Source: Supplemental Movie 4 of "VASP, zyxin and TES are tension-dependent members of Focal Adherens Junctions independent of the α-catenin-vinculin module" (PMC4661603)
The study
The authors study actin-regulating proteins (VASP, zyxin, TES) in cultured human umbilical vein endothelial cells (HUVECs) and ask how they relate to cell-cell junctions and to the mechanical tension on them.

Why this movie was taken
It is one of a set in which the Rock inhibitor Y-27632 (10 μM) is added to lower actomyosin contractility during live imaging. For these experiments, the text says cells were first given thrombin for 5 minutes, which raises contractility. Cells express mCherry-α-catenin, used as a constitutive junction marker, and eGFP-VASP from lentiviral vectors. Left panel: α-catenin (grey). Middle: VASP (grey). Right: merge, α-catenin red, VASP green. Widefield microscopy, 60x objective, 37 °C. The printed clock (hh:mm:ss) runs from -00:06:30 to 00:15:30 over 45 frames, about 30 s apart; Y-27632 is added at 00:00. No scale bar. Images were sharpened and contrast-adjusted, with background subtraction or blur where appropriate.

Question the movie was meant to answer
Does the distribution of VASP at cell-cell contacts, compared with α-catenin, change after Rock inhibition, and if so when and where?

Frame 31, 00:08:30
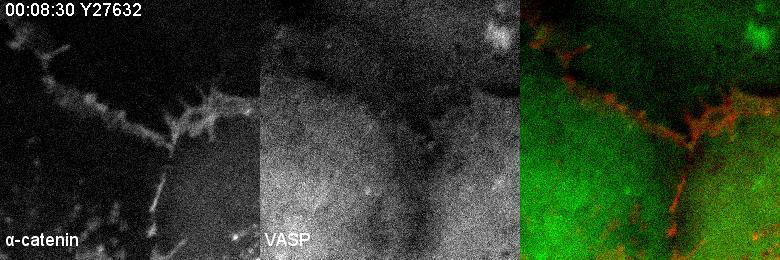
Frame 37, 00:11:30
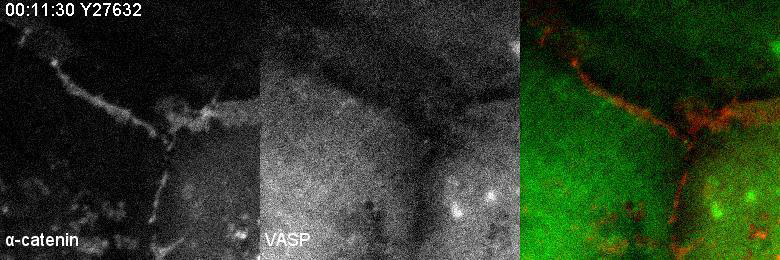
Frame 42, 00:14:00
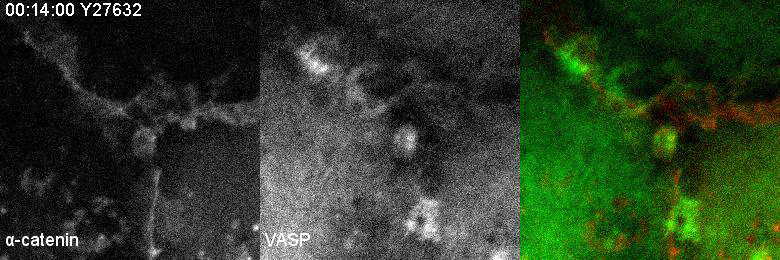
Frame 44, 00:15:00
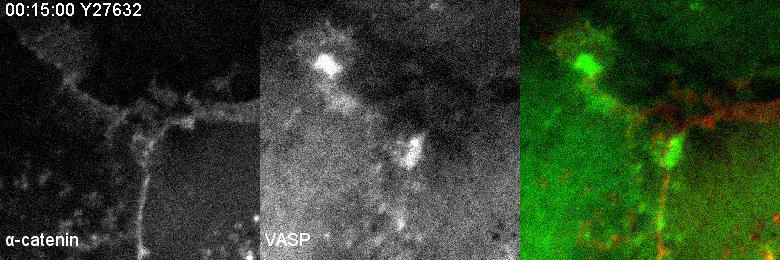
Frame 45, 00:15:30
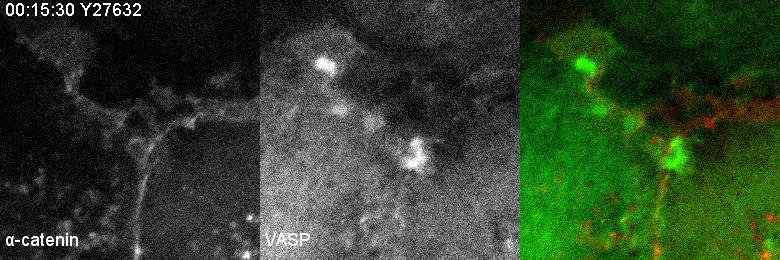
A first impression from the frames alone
A VASP-filled lobe forms beside a break in the α-catenin line and α-catenin then bridges it, with Rock inhibited. Seen: between the corner and the lower strand α-catenin is absent or nearly so at 11:30-14:30. A rounded α-catenin lobe appears at 13:30, is full of VASP at 14:00, and VASP shifts to the side facing the right-hand cell at 14:30. By 15:00 a continuous α-catenin line passes the VASP crescent, which at 15:30 lies beyond that line. Known: junction-associated lamellipodia form where cadherin is diluted and lay down new adhesions. Inference: endothelial cells can reseal a depleted contact by local protrusion without strong Rock activity. The order suggests that VASP-rich actin comes before cadherin regrouping, but one event at 30 s intervals cannot show cause.

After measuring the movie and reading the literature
Relaxed vessel cells partly patch a junction gap
In one movie of blood-vessel cells relaxed by a drug, a small lobe rich in the actin regulator VASP formed over one break in a cell junction and the break narrowed, but the junction protein was in the lobe no later than VASP and repair by such lobes is already known.

The core of the event is real, but it is one event and the repair is incomplete. On the contact just beneath the three-cell corner, the α-catenin line fades after Y-27632 and a break is open from about +07:00, while the strand below stays clear. At +13:00 a disc of α-catenin buds from the corner; by +14:00 it is full of VASP, and by +15:30 VASP lies on the side facing the right-hand cell. The break narrows from 26 rows to 4 at +15:00, then shows 9 rows again in the last frame. The reader's continuous line is therefore too strong.

The likeliest reading is a junction-associated lamellipodium spreading over a cadherin-poor spot. That identity, the protruding cell and the cause of the narrowing are untested: there is no actin, membrane or VE-cadherin label, no perturbation, and no repeat of VASP with this drug.

The suggested order, VASP-rich actin before cadherin, is not supported. α-catenin reaches half its rise together with VASP or up to about 30 s earlier, and the smallest ROI cannot tell them apart. VASP patches are common: of 16 lasting patches after the drug, 2 of 16 end with clearly more local α-catenin, using fixed regions. On the upper-left contact an intact line weakens as VASP rises. Two lower breaks closed with no VASP lobe, but their pieces slid together, so they neither support nor refute the need for VASP; such sliding may also have helped at the main gap. A slight broadening of the strand in the last three frames and a regional VASP rise add some doubt.

Of four other movies, none shows the full sequence. The zyxin movie has similar rounded α-catenin lobes without a prior break; the TES and vinculin movies show gaps that widen or persist; thrombin with VASP shows no such lobe in sampled frames.

The source paper reports only VASP loss. Its Figure 4B uses this field, and the still labelled 10 minutes matches +03:30 on the movie clock, before the break opens; its plots also stop before the lobe.

The biology is known. The same dose of Y-27632 raises the number of junction-associated lamellipodia in HUVECs; these make cadherin plaques that close gaps, local lamellipodia close three-cell gaps, and VASP at lamellipodial edges is expected. What remains is a live VASP-labelled example, worth a low score.

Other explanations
1) One of many VASP patches, by chance at the gap (about 0.35 as the account of the repair). For: 16 lasting patches after the drug, several appearing together from frame 39-42; on the upper-left contact an intact line weakens (ridge 38-51 in four of five bins at frame 39, the first 22, to 11-28 at frame 44) as VASP on it rises from about 40-60 to 53-144. Against: this lobe carries α-catenin from its start and has the largest lasting α-catenin gain.
2) Sliding and joining of existing strands (about 0.25). For: two other breaks lower on the same contact closed with local VASP below flanks (rows 208-222 by frame 31; rows 224-240 nearly by frame 40). Run ends show the pieces moved towards each other: upper piece end 208 to 213, lower piece 226-246 shifting to 219-236 before joining at frame 31. So these are closures by movement and do NOT show α-catenin added without VASP. In the main gap the lower strand top moves 171 to 161 (frames 43-44) and back to 173, so movement may contribute there also.
3) Focus or tilt change (about 0.08): slight broadening in frames 43-45, but the strand stays sharp.
4) Bleed-through (about 0.02): a check.

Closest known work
Nearest: PMC7411154 (opened by keyword): HUVECs, 10 µM Y-27632, 10 min; more JAIL and Coronin 1B at junctions. Same cells, drug, dose and structure; fixed cells, no VASP, no single gap followed.
PMC7815704 (opened; review): JAIL overlap, VE-cadherin plaque, gap closure. Same sequence; no Rock inhibitor or VASP in returned passages.
PMC5738342 (opened): Y27632 lowers relative VE-cadherin concentration, proposed to allow JAIL.
PMC4320108 (opened): local lamellipodia close a three-cell gap after thrombin; GFP-actin.
PMC6119192 (opened): zebrafish, VE-cadherin diffuse in the protrusion from its start; existing junction kept.
PMC10340426 (opened; review): Ena/VASP at endothelial lamellipodial edges and needed for barrier.
PMC10173786 (opened): MDCK junctional lamellipodia-like protrusions with VASP complex.
Left as new: only a live VASP/α-catenin example at one gap under Rock inhibition.

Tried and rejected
VASP before cadherin: not supported. Fully continuous new line: rejected. My earlier idea that two lower breaks regained α-catenin without VASP: withdrawn, since the pieces moved together. VASP lobes restoring α-catenin in general: 2 of 16, rejected, and the upper-left contact weakens. Bleed-through and gross defocus: rejected. A first patch count failed with a script error and was rerun. Registration across frame 14 failed and was not used.

